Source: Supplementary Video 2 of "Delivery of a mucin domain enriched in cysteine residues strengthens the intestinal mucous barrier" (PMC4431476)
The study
The authors made transgenic mice carrying a gene for a secreted molecule of 12 consecutive copies of a mucin CYS domain (from human MUC5B), driven by the mouse trefoil factor 3 (Tff3) promoter. They study what it does to intestinal mucus and the gut barrier.

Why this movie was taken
It is part of the basic description of where the transgene is expressed. One line (Tg222) has GFP fused to the CYS-domain string, so the product can be looked for directly in unfixed tissue. The movie shows the gallbladder of a transgenic mouse, described in the text as fresh and ex vivo, imaged with a fibre-optic confocal endomicroscope (Cellvizio, 488 nm excitation). Green is fluorescence in the GFP channel; no other marker is mentioned. Single panel: the round area is the field of the fibre probe. The printed clock appears to run from 1 min 29.77 s to 1 min 34.51 s. Scale bar 50 µm. No wild-type gallbladder is shown alongside.

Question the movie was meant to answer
Is GFP fluorescence from the transgene detectable in fresh gallbladder, and if so, how is it distributed across the tissue?

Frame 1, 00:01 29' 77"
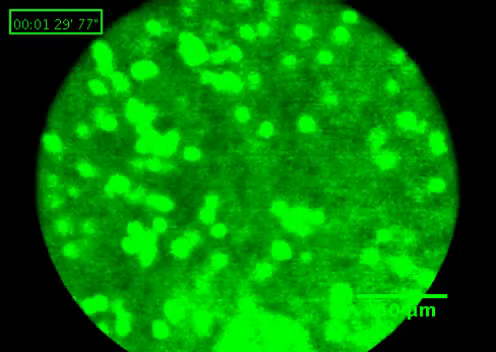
The gallbladder stores and concentrates bile behind a single layer of columnar epithelial cells, which absorb salt and water and secrete mucins that shield their surface from bile acids. In this mouse, cells that activate the Tff3 promoter should make the string of twelve MUC5B CYS domains fused to GFP, pass it through the ER and Golgi, and release it toward the lumen. CYS domains are thought to help mucins associate, so the product may stay in the mucus. The test is whether the fusion can be seen in unfixed tissue, and in which cells. The clip lasts about five seconds, too short to follow synthesis.

The tissue already holds strong fluorescence, distributed as a mosaic: many separate bodies roughly 8 to 13 µm across, about the size of a cell, some joined into clusters of 25 µm or more, with one patch near 50 µm wide. Much dimmer tissue lies between them. This fits product-loaded epithelial cells, singly or in groups, but secreted globules caught in mucus could look similar, and no cell borders or nuclei are resolved. The brightest bodies look saturated, so their levels cannot be ranked. Bile pigments and autofluorescent cells also emit in this channel, and without a wild-type gallbladder, GFP remains probable rather than proven, especially for the diffuse background.

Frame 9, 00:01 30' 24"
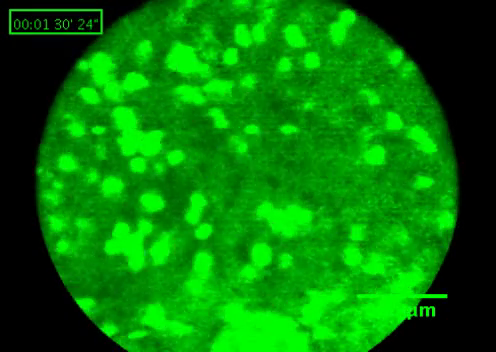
The gallbladder surface is being displaced under the probe, and its labelled bodies travel together as part of a cohesive layer. Within half a second most shift by roughly 8 to 10 µm, first one way and then back past their start, yet the cross-shaped cluster and its neighbours keep their arrangement. Globules floating freely in bile would probably scatter, so this favours cells held in the epithelium. Globules trapped in a stiff mucus gel could move the same way. The large patch moves much less than nearby bodies, so it may lie at another depth, or the tissue may be bending.

A faint streak beside one cluster now appears as two separate bodies, and an elongated body has lost its dim tail, probably because the focal plane crosses the tissue at a slightly different depth. The brief flattening and shearing of bodies is scan distortion during movement, so none of this shows secretion or contraction.

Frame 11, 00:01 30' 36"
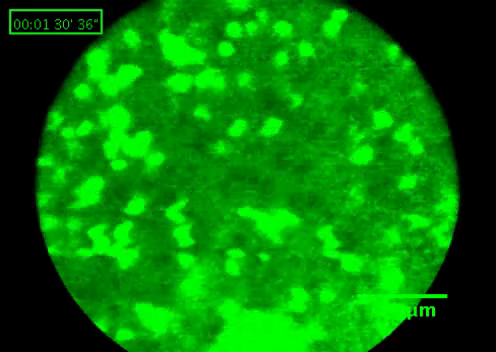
The gallbladder surface slides again under the probe, and its labelled bodies keep their neighbours, which further favours a cohesive epithelium, or product held in stiff mucus, over globules drifting in bile. Within 0.12 s most upper and middle bodies move together by about 5 to 10 µm. Two thin bodies near the centre are now rounded and 8 to 10 µm across, so their flatness was scan distortion and their true size is cell-like.

The zigzag outlines and split cross-shaped cluster come from the surface moving while each line was scanned. Tissue just beyond that break has shifted less in this scan. The large patch, however, keeps its outline although bodies at its level have slid by roughly 10 µm or more since the first scan, so scan timing alone cannot explain its stillness; it probably does not belong to the sliding layer.

A small dim body and a granular area disappear, probably through a focus change or overlap. The mosaic and diffuse signal otherwise persist, with no visible burst of release. What drives the motion, probe or tissue, cannot be told.

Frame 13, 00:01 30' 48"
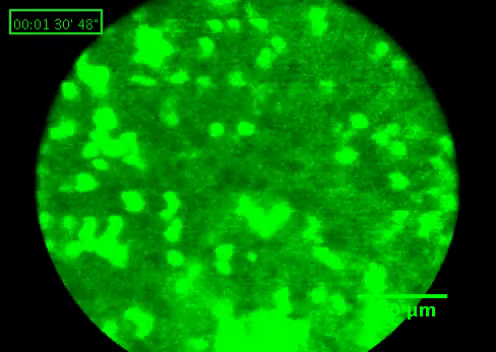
The labelled layer keeps sliding the same way, and this time it also seems to deform. Within 0.12 s most bodies keep their neighbours, but the irregular cluster near the field margin travels only about 8 to 9 µm while the pair of round bodies level with it travels about 11 to 14 µm. The two bodies of the pair also draw closer together. Because all these lie on nearly the same scan lines, scan timing alone cannot explain the differences: local bending or compression, or bodies at different depths, probably contributes.

Two dim bodies near the pair move farther still, roughly 18 µm, and look fainter or stretched, which suits product at another depth, perhaps in mucus or in cells on a fold. The previously split cross-shaped cluster, which lies lower in the field, is continuous again, confirming that its break was a scan artefact. A body now abuts the large patch, and a diffuse area beside it looks brighter, more likely from displacement and focus than from secretion.

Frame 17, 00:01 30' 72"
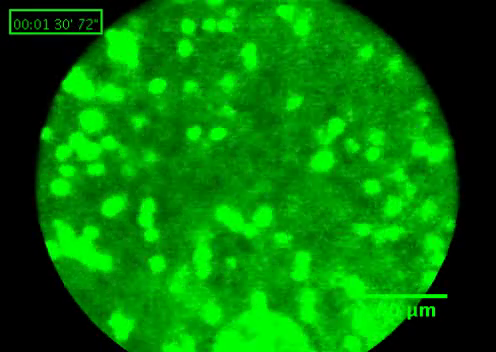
The gallbladder's labelled layer goes on sliding in the same direction under the probe, mostly by about 10 to 15 µm over 0.24 s, while neighbours broadly keep their order. Over the past half second it has travelled about 25 to 40 µm as one sheet. With bodies now rounder, the irregular cluster near the field margin resolves into at least five rounded bodies of roughly 8 to 14 µm, and the V-shaped cluster into an elongated body beside a round one. Their earlier fused shapes therefore came partly from scan motion and focus, so these bodies look more like adjacent loaded cells than continuous secretion, although packed mucus globules remain possible.

The pair of round bodies again travels farther than the cluster level with it, about 13 to 16 versus 10 µm. Within the pair, the spacing has fallen from about 21 to 13 µm in half a second. This supports local strain or different depths. The large patch now has a smooth dome-like edge and does not follow the slide, while the projection on it moves about 13 µm, so the two are probably separate. A fold of this epithelium should have moved with it; material held against the probe is likelier. No release is evident.

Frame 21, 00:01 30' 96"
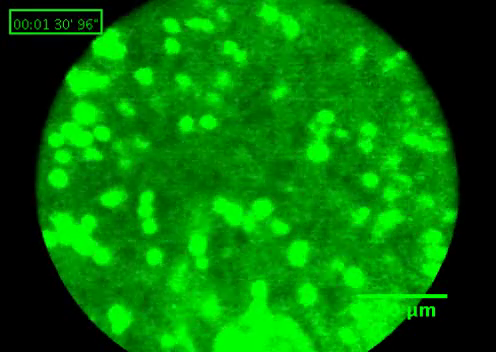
The gallbladder's labelled layer is still sliding but now settling, with the shift passing through it unevenly. Bodies in the upper half move about 6 to 9 µm within the first 0.12 s and then nearly stop, whereas many lower bodies shift mainly in the next 0.12 s, by about 4 to 7 µm. That delay could be tissue deforming or scan timing. The pair of round bodies and the irregular cluster near the field margin now move almost together, so the strain between them does not continue.

As motion slows, several elongated shapes resolve into two or three rounded bodies, strengthening the view that the product sits in discrete cell-sized units, loaded cells or packed globules.

The large patch still barely moves while its projection shifts about 6 µm with the neighbouring bodies, and the tissue between them looks like a tapered neck. This could be a stretched mucus strand or mere overlap. Mucus or other material stuck to the probe would stay still in this way. No release is evident.

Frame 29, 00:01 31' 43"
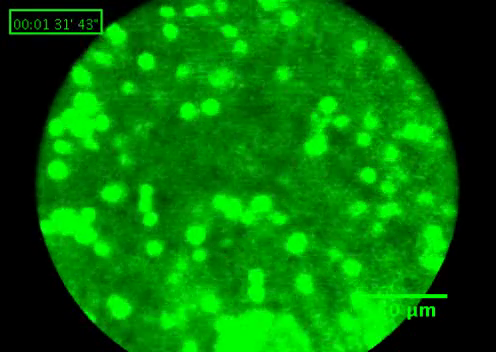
The gallbladder's labelled layer now drifts slowly and steadily, mostly one way by about 3 to 8 µm over 0.47 s, so its bodies appear nearly free of scan distortion. Most are round, about 8 to 12 µm across, and keep their neighbours, which fits loaded epithelial cells but does not exclude packed mucus globules.

The projection beside the large patch now resolves into two round bodies with a gap separating them from the patch, which again barely moves. The tapered neck was therefore more likely overlap than a mucus strand: these bodies slide past the patch without visible attachment.

Elsewhere, a dim body emerges from a fused cluster, and another faint body comes to overlap one that hardly shifts. Labelled material therefore probably lies at more than one depth, as on folded epithelium or in mucus above it. A faint group fades as it moves, probably leaving focus. The dim tissue across the whole field is also about 15% darker than at the start. A loss this widespread suggests bleaching under the laser rather than secretion, though focus drift could add to it. No body visibly discharges its contents.

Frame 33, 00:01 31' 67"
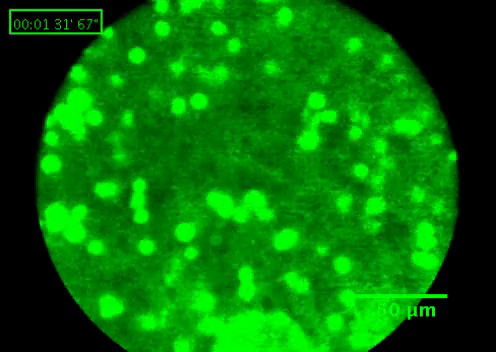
The gallbladder's labelled layer keeps drifting but now mainly sideways to its previous course, most bodies moving about 4 to 7 µm in 0.24 s and keeping their neighbours, so it still behaves as a cohesive sheet. The pair of round bodies travels about 6 to 7 µm, while the clusters on either side of it at the same level move about 5 to 6 µm. A difference of only about 1 µm is too small to show renewed strain.

A dim group beside the pair moves farther, about 9 µm, mostly in the first 0.12 s, and gathers into one compact body, more likely entering focus than accumulating product. A short rod now resolves into two rounded bodies, with a third below, again favouring cell-sized units, loaded cells or packed globules. One lump at the margin of the large patch shifts about 7 µm while the patch's top barely moves, so part of its outline is probably overlapping bodies. No release is evident.

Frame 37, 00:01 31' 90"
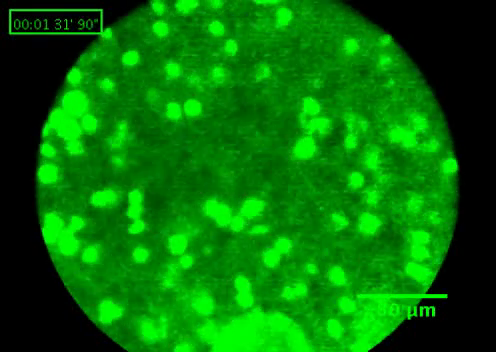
The gallbladder's labelled layer keeps sliding as a connected sheet, but different regions move by different amounts. In 0.24 s the uppermost bodies move only about 1 to 2 µm, the pair and the clusters level with it about 4 to 5 µm, and many bodies below them about 5 to 9 µm, while the large patch stays nearly still. The pair and its neighbours on the same scan lines therefore move together. Wider bending is possible, but the line scan could add some of this gradient, especially as the drift changes direction partway through.

An oval body resolves into two touching round bodies of about 9 to 10 µm within 0.12 s. That is far too fast for cell division, so it was probably already two loaded cells or globules. Beside the group that faces the pair across a body-poor area, a bright body slides about 10 µm over a dim one that barely moves, again suggesting labelled material at more than one depth. No release is evident.

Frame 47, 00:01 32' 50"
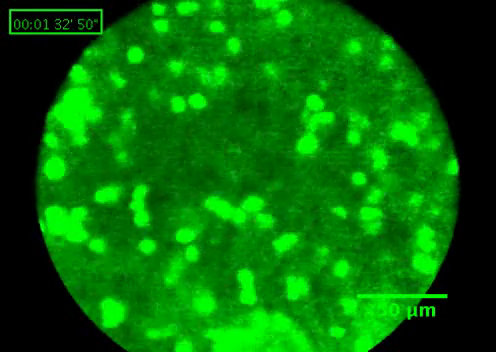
The gallbladder's labelled layer changes from a steady drift to a rapid back-and-forth shift, its bodies reversing direction within 0.1 to 0.2 s and keeping their neighbours. The pair of round bodies first moves about 5 µm away from the upper edge, then returns past its start, reverses and returns again. Gallbladder smooth muscle usually contracts over seconds or longer, so probe or specimen movement is now the likelier cause.

After these reversals, the pair has a net shift of about 4 µm, the group facing it across the body-poor area 2 to 3 µm, and several lower bodies about 6 µm; the large patch's top stays nearly still. The irregular cluster at the field margin, which had shown separate bodies, closes into one saturated mass by midway and stays closed despite a further reversal. Scan timing alone therefore does not explain it well. Local compression or overlap at different depths is likelier than fusion of cells. A thin body below the V-shaped cluster again resolves as round. No release is evident.

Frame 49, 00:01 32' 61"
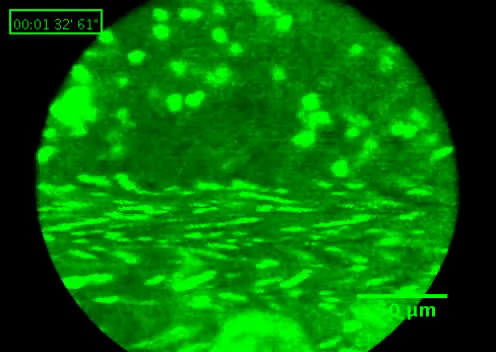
The gallbladder surface is jolted under the probe partway through this scan, so the streaks are cell-sized labelled bodies caught in rapid motion, not fibres or secretion. Bodies in the upper half move only about 1 to 4 µm and stay rounded, while lower ones are flattened to a few micrometres and drawn out to as much as 25 to 30 µm. The streaks outnumber the bodies seen there before. Either the same bodies crossed the scan several times, or tissue from outside the field was swept through. Their slant alternates, suggesting the sideways motion reversed. Change this abrupt points to probe or specimen slip rather than gallbladder muscle.

The large patch keeps a smooth dome in nearly the same place, although bodies on the same scan lines are sheared, and the bumps on its top are gone. It therefore seems uncoupled from the sliding layer. This argues against a fold and favours labelled mucus or other fluorescent material stuck to the probe; those bumps were probably overlapping bodies. Release cannot be judged in the sheared half.

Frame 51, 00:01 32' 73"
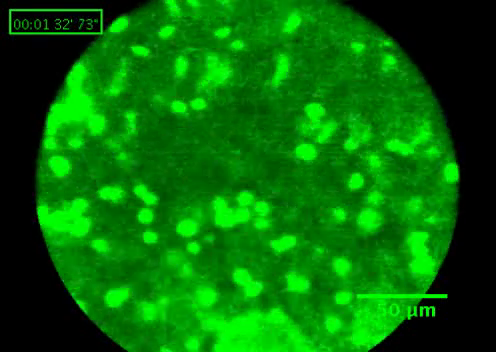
The gallbladder's labelled layer comes through the slip as a mosaic of separate cell-sized bodies. Within 0.12 s the streaked lower half again shows rounded bodies, mostly about 8 to 12 µm across, singly or in small clusters. This supports scan distortion as the cause of the streaks and argues against tearing or smearing of soft secretion. Loaded epithelial cells explain that resilience well, but globules in stiff mucus could too. Individual lower bodies cannot be traced through the sheared scan. Where the V-shaped cluster lay before the slip there are now about five bodies, so the tissue has probably returned at a slightly different place or depth.

The layer is still moving. Upper bodies shift only about 2 to 3 µm, the pair about 4 µm, the group facing it across the body-poor area 5 to 7 µm, and the body below that group about 11 µm. Some bodies above the pair are drawn out to nearly 20 µm, so scan timing probably contributes to this apparent stretching.

The large patch stays nearly in place but regains bumps on its margin, supporting overlap by bodies of the sliding layer. No release is evident.

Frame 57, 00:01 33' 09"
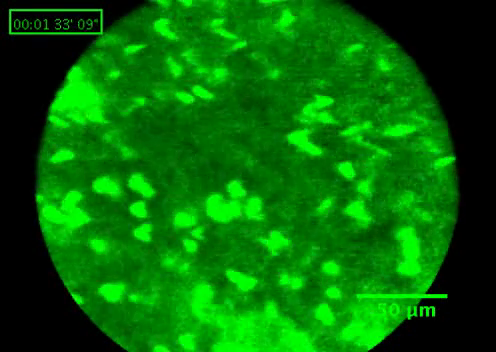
The gallbladder's labelled layer is jolted again and springs back almost to where it was, so its bodies behave as anchored parts of a sheet. Streaks cross the lower third in one scan, yet 0.12 s later the same bodies there are rounded, in the same order and within roughly 4 to 6 µm of their earlier places. This time they can be matched across the jolt. That favours cells held in the epithelium, though globules in an elastic mucus gel could recoil too.

Upper bodies then become slanted and zigzag, with slants reversing several times in one scan. Vibration of the probe or specimen explains this better than smooth muscle, which is far slower.

One body of about 12 µm gives way to two smaller, dimmer ones, probably through changed focus or overlap. The large patch keeps its outline but turns granular as most of it falls below saturation. Dim tissue throughout the field is by now about a quarter darker than at the start, so bleaching explains the patch's new texture better than release; no spreading cloud appears.

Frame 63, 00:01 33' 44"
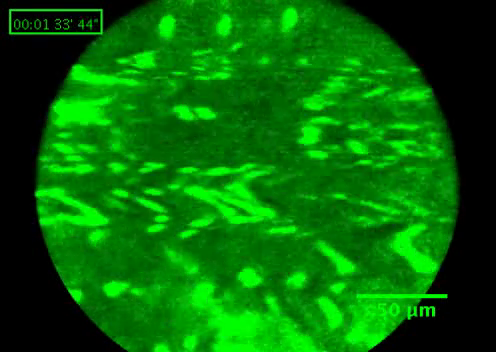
The gallbladder's labelled layer settles, then takes its strongest jolt so far. By 33' 32" the zigzag shapes have become separate rounded bodies, mostly about 8 to 12 µm across and in their earlier order, again fitting loaded cells in a cohesive epithelium, or globules in elastic mucus. About 0.12 s later, bodies across the middle are drawn into streaks up to roughly 40 µm long that double back in V shapes, while many lower bodies remain recognisable within about 5 µm of their places. Such abrupt reversals fit probe or specimen slip, not smooth muscle.

The saturated mass at the field margin shears with the layer, as expected of packed bodies that belong to it. The large granular patch at the lower edge does not: its outline stays where it was. That contrast is what material stuck to the probe should show, although in this scan the bodies near the patch also moved little. Streaking prevents any judgement of release in the sheared region.

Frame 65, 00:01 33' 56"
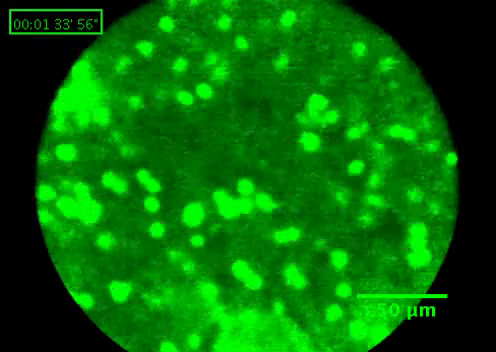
The gallbladder's labelled layer comes through its strongest jolt intact. Within 0.12 s the streaks and V shapes give way to rounded bodies, mostly about 8 to 12 µm across, singly or in tight groups. The central streaks resolve into a cluster of several bodies and the V at the right margin into a short column. Bodies at the upper edge shift only about 1 µm and many lower ones about 3 to 5 µm, but the pair about 8 to 12 µm. This elastic recovery fits loaded cells anchored in epithelium, though globules in stiff mucus remain possible.

A nearly body-free area about 90 µm long persists below the pair. The bodies around it carried it along during the long slide of the first second, so it belongs to the tissue and is not a shadow of the probe. Labelling therefore looks patchy, perhaps from uneven expression or from focus on uneven tissue.

The sheared mass at the left margin is whole again. The broad, granular patch at the lower edge barely moved, so material stuck to the probe remains plausible there. No release is evident.

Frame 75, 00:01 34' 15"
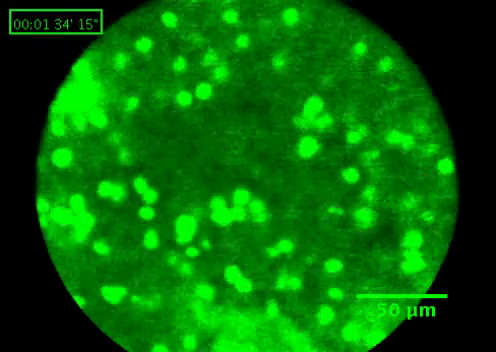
The gallbladder's labelled layer first sways gently and then slides unevenly, without another jolt. The pair moves out about 4 µm and returns almost to its start, while the largest round body below the body-free area barely shifts until about 33' 92", then moves about 8 µm in the last 0.24 s. The two sides of that area end about 8 µm farther apart, through stretch or scan timing. No bodies enter the area as its borders move, which favours patchy labelling over probe shading, though focus could still contribute.

As the layer shifts, the central cluster separates into at least four rounded bodies, several rods into pairs, and the lower edge of the left-margin mass into distinct lobes. That mass is therefore probably partly packed cell-sized units, with a saturated core that hides the rest. Loaded epithelial cells fit best, but packed mucus globules remain possible.

The granular lower patch keeps its outer edge in place. It stands out less, partly because it is slowly dimming like the rest of the field and partly because diffuse material of the moving layer overlaps it. No release is evident.

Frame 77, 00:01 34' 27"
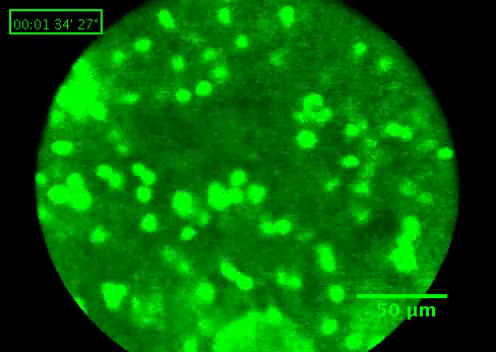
The gallbladder's labelled layer shifts in the reverse direction and partly returns within 0.12 s. Displacement grows from about 1 to 2 µm at the pair to 11 µm at the central cluster and 14 µm at the largest round body, then falls almost to zero farther down; one body near the lower edge moves about 7 µm the opposite way. Bodies are flattened across much of the upper and middle field and several below are drawn out, as expected if motion reverses partway through the scan.

The body-free area narrows by more than 10 µm, undoing its earlier 8 µm widening, so that change was transient, through scan timing or elastic strain. It still gains no bodies, again fitting patchy labelling.

Two neighbours below the central cluster now resolve as separate rounded bodies. The granular lower patch again shows a clear dome in the same place and at much the same overall brightness, so its outline had only been blurred by overlapping material, not lost. No release is evident.

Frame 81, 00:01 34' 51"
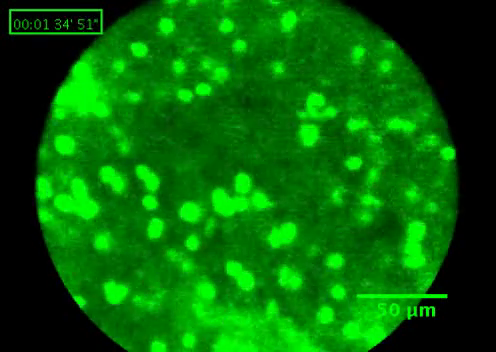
The gallbladder's labelled layer sways once more and mostly settles, its bodies keeping their order as the movie ends. At 34' 39" the group facing the pair across the body-free area shears and its upper body lengthens; 0.12 s later the group is recognisable again, about 2 µm from its start. The largest round body shifts 6 to 7 µm net, while some bodies near the lower edge move about 6 to 7 µm toward it, so the layer is briefly strained or unevenly scanned. The body-free area reopens by about 5 µm and still gains no bodies, and an elongated body becomes a single round one about 10 µm across.

The lower patch looks broader where diffuse material overlaps it, but its outer edge lies where it was at the start, although the layer has slid tens of micrometres past it. Fluorescent material held against the probe explains that better than a fold.

Over five seconds, dim tissue loses about a quarter to a third of its brightness across the field, most likely by bleaching. Strong fluorescence still marks scattered cell-sized bodies, probably loaded epithelial cells, without evident release. Without a wild-type gallbladder, its identity as GFP remains probable.

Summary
The gallbladder's columnar epithelium concentrates bile and secretes protective mucins. In this mouse, cells activating the Tff3 promoter should make the CYS-domain–GFP fusion and export it toward the lumen. From 1:29.77, strong fluorescence already marks scattered bodies, mostly 8 to 13 µm across, singly or in clusters, against dim tissue. Most behave as one deformable layer. It slides about 30 to 50 µm in one main direction during the first second (to 1:30.72), drifts (1:30.96 to 1:31.90), reverses rapidly (around 1:32.50), and is jolted at 1:32.61, 1:32.85 to 1:33.09 and 1:33.44. By 1:33.56 the streaks are rounded bodies again, and at 1:34.51 neighbours still keep their order. This suggests loaded cells anchored in epithelium, though globules in stiff mucus could behave likewise. Probe or specimen movement explains such speed better than smooth muscle. Several fused shapes resolved into cell-sized units. One patch near 50 µm wide kept its outline fixed in the field while the layer slid past, so it probably is not part of that layer. Dim tissue lost about a quarter to a third of its brightness across the field, most likely by bleaching. No release was evident, but five seconds is too short to judge synthesis or slow secretion.

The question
The movie answers it partly. Strong GFP-channel fluorescence is clearly detectable in fresh gallbladder throughout, best judged when motion is low (1:29.77, 1:30.72, 1:32.50, 1:34.51). Its distribution is a patchy mosaic: many bright, discrete, cell-sized bodies and clusters, much dimmer tissue between them, and an area about 90 µm long almost without bodies. The broad patch at the lower edge should not be counted as tissue expression. Frames such as 1:33.44 are too sheared to map. Attribution to the transgene is probable, not shown, because bile pigments and autofluorescent cells also emit here and no wild-type gallbladder is included. The paper's companion colon movie gives indirect support: its wild-type panel is almost dark apart from a few bright patches, whereas one transgenic panel shows scattered cell-sized bodies, but organ and display differ. Gallbladder epithelium also makes detectable product in Muc5b-GFP mice (PMC5353722). Saturation and dimming prevent ranking of levels, and without borders or nuclei, cell identity remains inferred.

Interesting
1. Bright bodies are scattered, and the area largely free of them travelled with the layer and gained none as its borders moved. It is therefore not probe shading. It could reflect Tff3 activity in a subset of cells, transgene silencing, or uneven focus. I am fairly sure of the patchiness, not its cause. Compare wild-type and Tg222 whole mounts, combining anti-GFP and an epithelial marker with in situ hybridisation for Tff3 and the transgene.

2. The bodies seem wide for gallbladder columnar cells seen end-on, and no release was evident. Cells may be swollen with stored product, although saturation enlarges bodies, and globules or autofluorescent immune cells are alternatives. A recombinant string of twelve CYS domains stiffens mucus elsewhere (PMC6861317), so a stiff labelled gel is also plausible. Confidence is low. Confocal stacks with membrane, nuclear, mucin and immune markers would distinguish these; longer imaging after a secretagogue would test release.

3. The broad lower patch stayed in place through slides and jolts, and turned from smooth to granular as it dimmed below saturation. Fluorescent material stuck to the probe fits best; autofluorescent particles likely to stick to the probe are reported with the same kind of instrument (PMC5353722). Confidence is moderate. Wipe the probe, rinse the tissue and re-image: stuck material should vanish or keep its place in the field, whereas tissue should move with the specimen.

